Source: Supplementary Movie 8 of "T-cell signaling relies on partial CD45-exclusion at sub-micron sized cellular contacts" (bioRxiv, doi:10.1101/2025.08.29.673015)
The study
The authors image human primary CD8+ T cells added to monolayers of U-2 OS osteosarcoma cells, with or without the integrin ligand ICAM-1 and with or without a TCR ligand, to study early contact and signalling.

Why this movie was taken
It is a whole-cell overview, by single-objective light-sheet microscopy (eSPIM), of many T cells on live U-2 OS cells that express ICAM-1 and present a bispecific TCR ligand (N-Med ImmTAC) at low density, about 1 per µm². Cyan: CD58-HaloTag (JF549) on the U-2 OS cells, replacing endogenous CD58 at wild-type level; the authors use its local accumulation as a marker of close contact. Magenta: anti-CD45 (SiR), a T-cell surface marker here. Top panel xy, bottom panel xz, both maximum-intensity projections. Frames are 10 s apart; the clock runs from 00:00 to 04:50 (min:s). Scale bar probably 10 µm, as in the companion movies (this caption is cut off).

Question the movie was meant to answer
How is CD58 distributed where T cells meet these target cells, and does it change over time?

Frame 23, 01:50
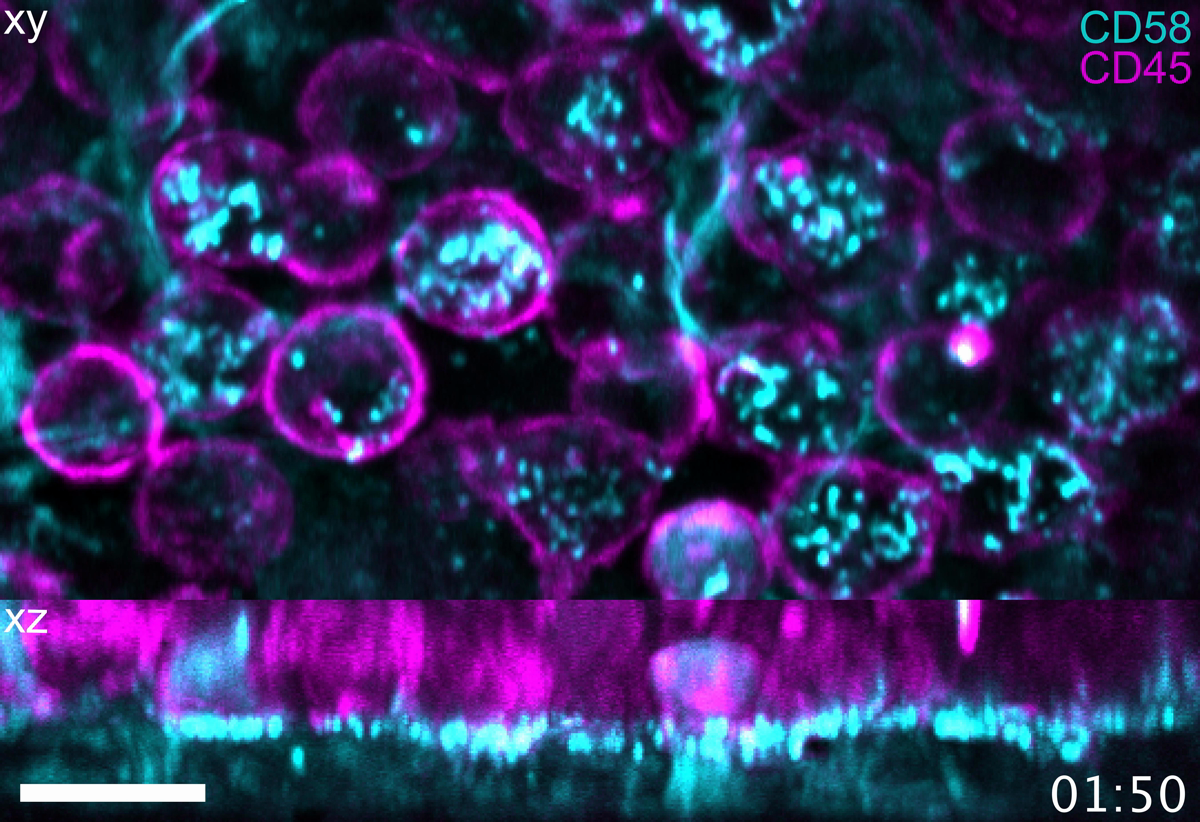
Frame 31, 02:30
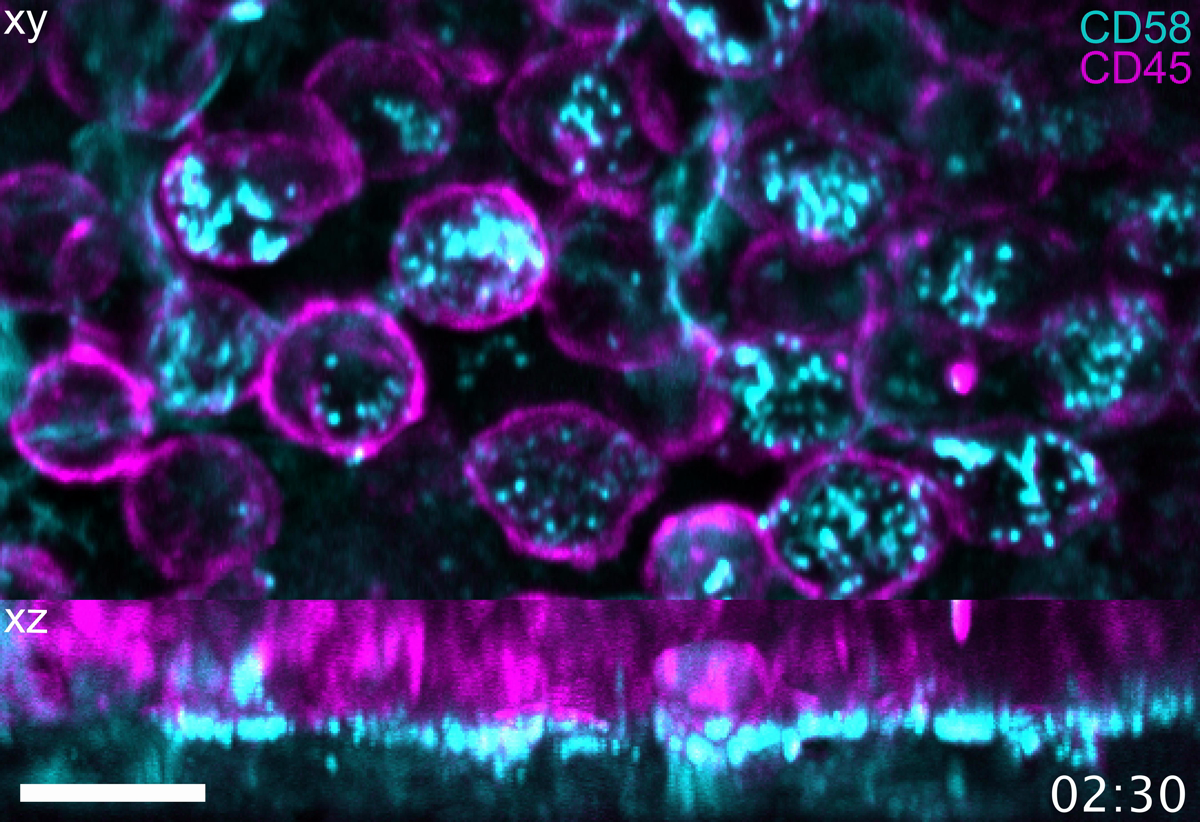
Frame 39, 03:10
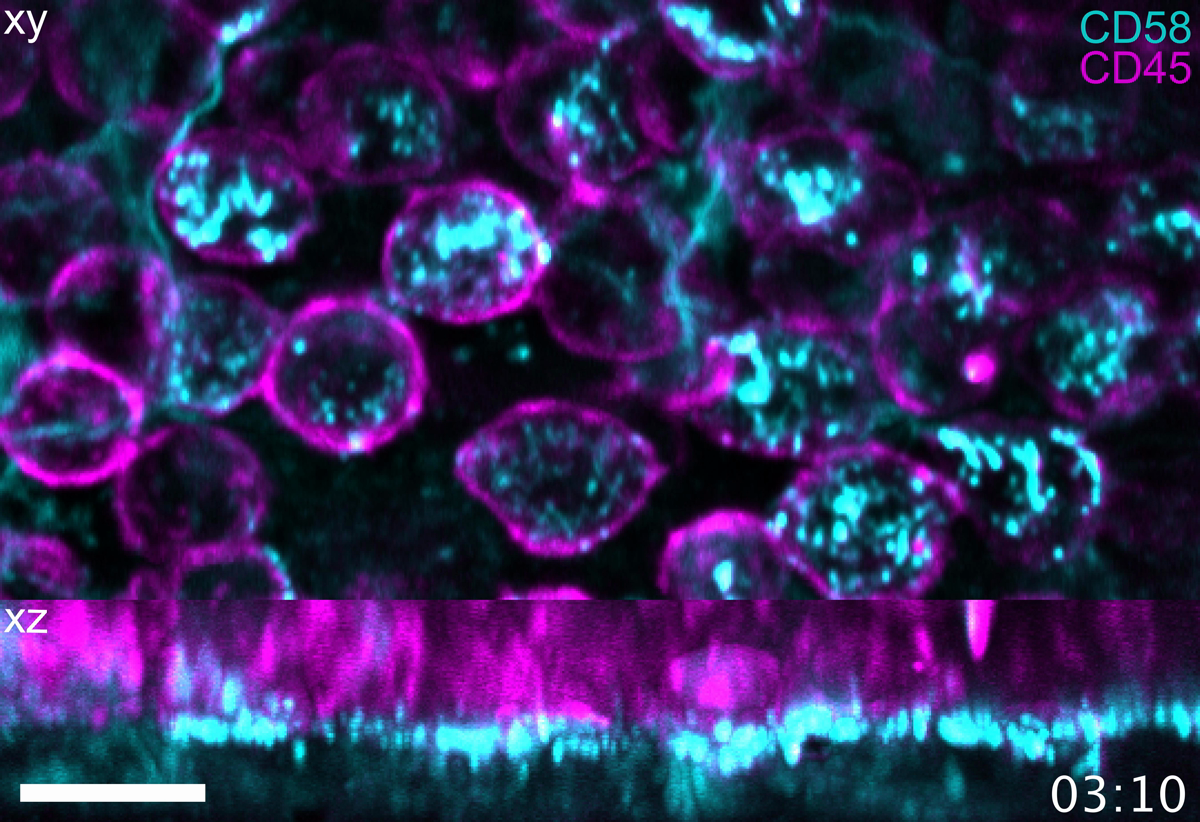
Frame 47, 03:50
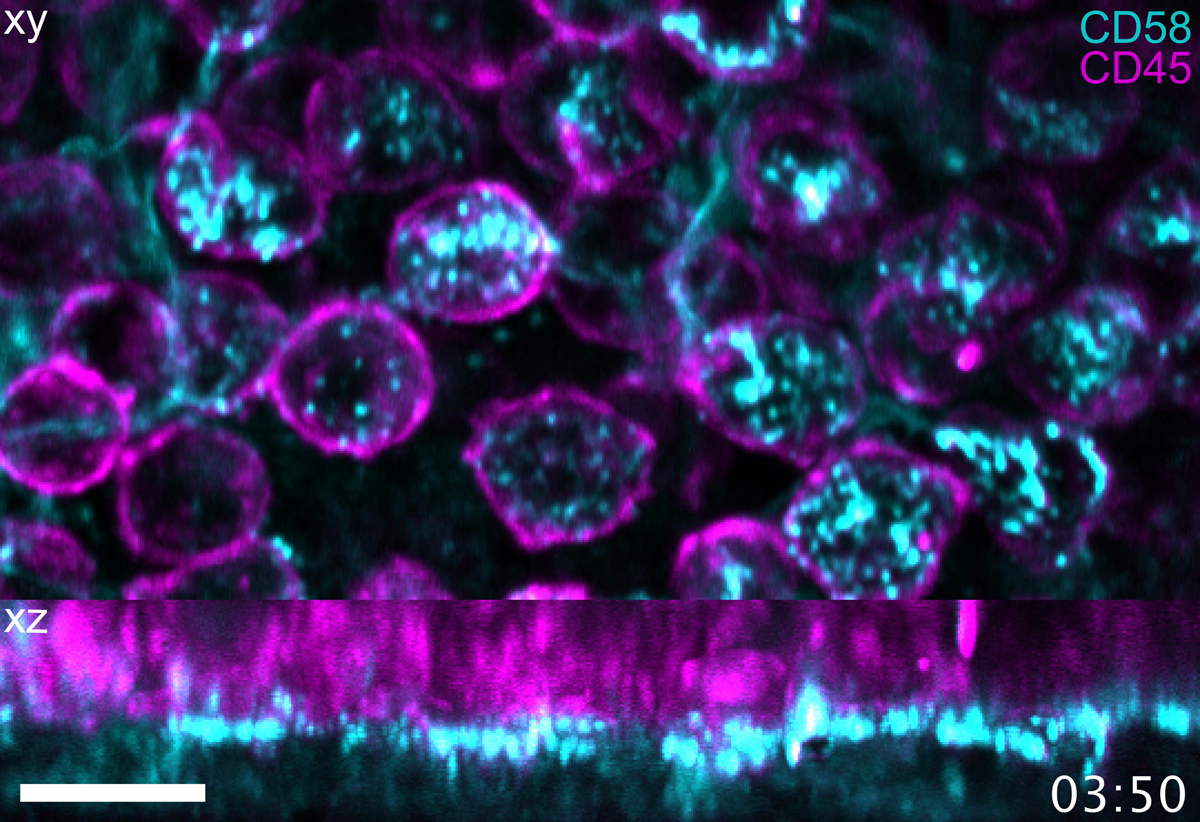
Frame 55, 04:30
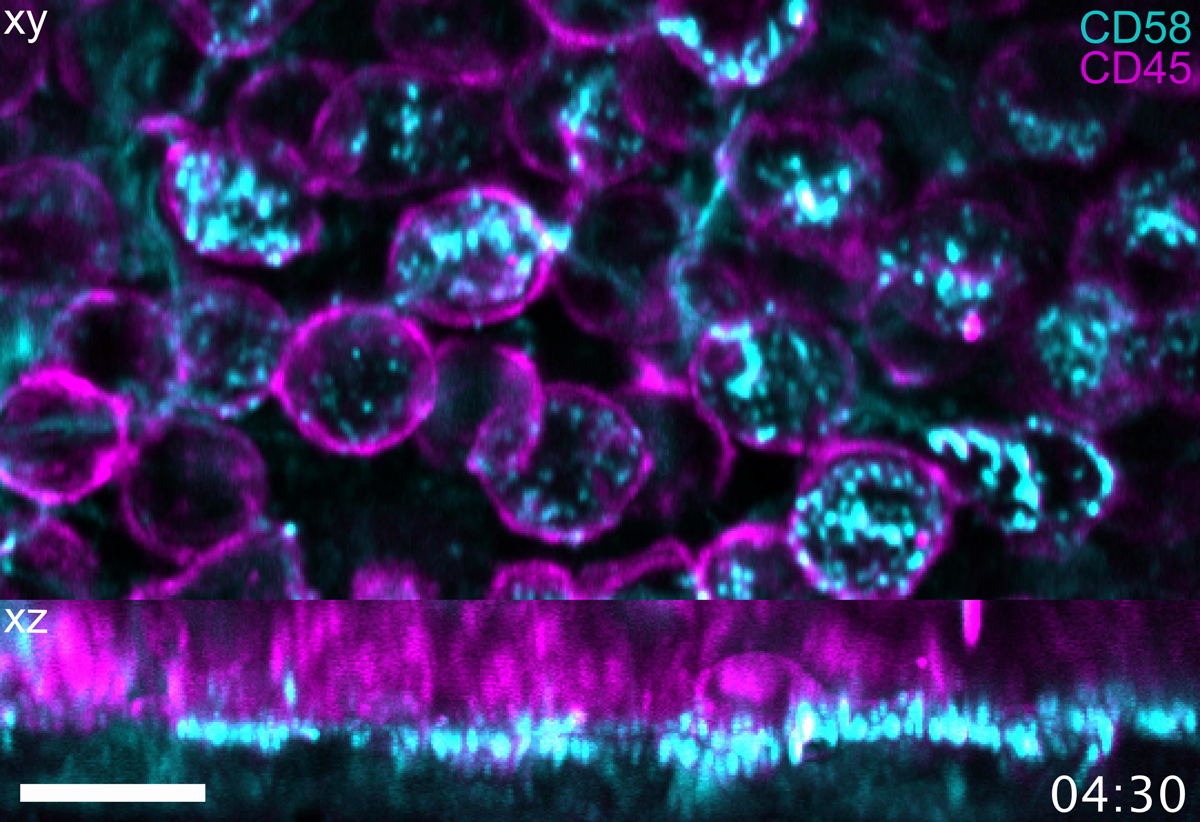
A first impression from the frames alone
Some T cells build a CD58 rim, in one case a beaded rim around a dense centre with a sparse zone between. Seen: by 04:30-04:50 the lower T cell has a dense central CD58 cluster, a rim of fairly evenly spaced spots just inside its CD45 outline, and fewer spots between. At 01:50-02:30 its spots filled the footprint more evenly. The cell at the upper border holds a CD58 arc, and the lower-right cell turns separate patches into strands plus an edge arc from about 03:00. Established: in other T-cell synapses, CD2-ligand complexes can form a peripheral corolla. Inference: a corolla-like sorting may arise from discrete contacts on a live tumour cell within about five minutes, while other T cells in the field do not make it. Rim spots might instead be contacts growing on edge ruffles, or side walls seen end-on.

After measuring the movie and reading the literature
A late ring that chance could draw
One T cell of seven measured in this movie looks, in its last half minute, like a beaded ring of contact spots around a bright centre, but randomly scattered spots give a similar profile and a cell without the T-cell trigger shows it too, so there is no good evidence of active sorting.

T cells touch targets through small spots where CD2 binds CD58. In mature synapses CD2-CD58 clusters can form an edge ring, the corolla. The first reader saw such a ring here and suggested that it may arise on a live tumour cell.

The picture is there, in 1 of 7 T cells measured in this movie. The cell near the lower border looks, from about 260 s, like a beaded rim around a dense centre with fewer spots between. CD58 intensity inward from its edge at 290 s is 111, then 76-79, then up to 223. The two other named cells carry arcs, not a ring with a centre, and one is mostly out of frame.

The decisive test goes against sorting. I scattered this cell's own spots at random over its footprint and asked how often chance gives an equally deep trough. At 260-290 s the answer is 7-47% of the time. Counting spots is slightly more favourable: the rim excess beats chance at 260 s in both runs and at 280 s in one, of 20 times tested without correction. The null was not tested on a synthetic ring, so a weak real pattern could be missed. A similar trough persists in 1 of 6 cells, and less clearly a second, in the movie without ImmTAC, so the profile does not require the TCR ligand. My own first draft had overlooked this.

Is the rim flat? Where a source can be assigned, rim spots reach about 1.9 µm higher than inner ones at 260-290 s, but this rests on 8 image columns, mostly one side, and a smaller difference was present before the ring. The cell outline shrinks by 13%. A shallow cup seen end-on is therefore plausible, not shown. The cell touches the crop edge and the side view includes signal from outside the visible field.

The paper shows this movie only to 160 s (Fig S5h). It describes centripetal motion and occasional multifocal accretions at physiological ligand, without large structured bull's-eye synapses. Its Fig 5a, a single plane in one cell, contains a loose loop of spots by my eye, which keeps a coplanar loop possible. The primary corolla paper could not be opened.

Verdict: the appearance is real in the pixels, but as a distinct biological pattern it is not established. Seen: one cell, about 30 s. Untested: cause, CD2, spacing, single slices, longer times.

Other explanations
(1) Edge contacts on the sloping wall of a shallow cup, seen end-on as the cell rounds up, about 35% as the main cause; may coexist with the above. For: in columns assignable to one source, rim spots top out higher than interior ones: z 689 (IQR 689-706; 8 columns, 3 times) against 723 (IQR 720-727; 45 columns) at 260-290 s, about 1.9 µm if z and x share a scale; CD45 area falls 13% from 190 to 290 s. Against: only 8 columns; the rim was already higher by 7 px at 200-250 s and 3 px at 140-190 s, so height did not begin with the ring; rim mean height differs less (711 against 728); 1 earlier x-band result was flat (280 s, x 895-910: top 722); left rim not assignable; cell touches the crop edge and the xz view contains signal from outside the xy crop. (2) Active corolla sorting, about 8%: position fits; random-placement, no-ImmTAC and height tests go against it; CD2, tail-mutant and slice tests cannot be run. (3) Contacts on edge ruffles, about 7%: not separable here. Saturation flattens the centre; duplicates, drift or bleaching do not create the pattern.

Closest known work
PMC7295915 (opened), nearest: review describing CD2/LFA3 clusters in a ring, the corolla, between dSMAC and pSMAC, with some complexes in the cSMAC. Same: edge spots plus a central pool. Differs: one cell, brief, not beyond chance. What is left as new: nothing demonstrated. PMC10036606 (opened): same group; microvillar CD2 contacts on bilayers; names the corolla as a large CD2 contact of mature synapses. PMC11969063 and PMC12311108 (opened): no passage on a corolla except a reference. PMC7611174 (Demetriou 2020, primary): tried, not available here, so not read. No corolla on a live tumour target was found in limited searches.

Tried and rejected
My first draft said the trough was absent before 260 s and absent from cells without ImmTAC; the repeat measurement showed earlier dips and a persistent trough in Movie 4 cell c, so both were withdrawn, and the cup reading was lowered from 60% to 35%. CD45-outline profile: no clear rim peak. Temporal correlation to assign a tall xz feature: ambiguous. First xy/xz checks spoiled by excluded rows and scale bar; repaired check: column maxima correlate 0.97 at 100 s, 0.81 at 290 s. Height of the other two cells' arcs: too few clean columns. The random-placement null pastes small spot patches by maximum on a flat background, and no run verified its power on a synthetic ring.

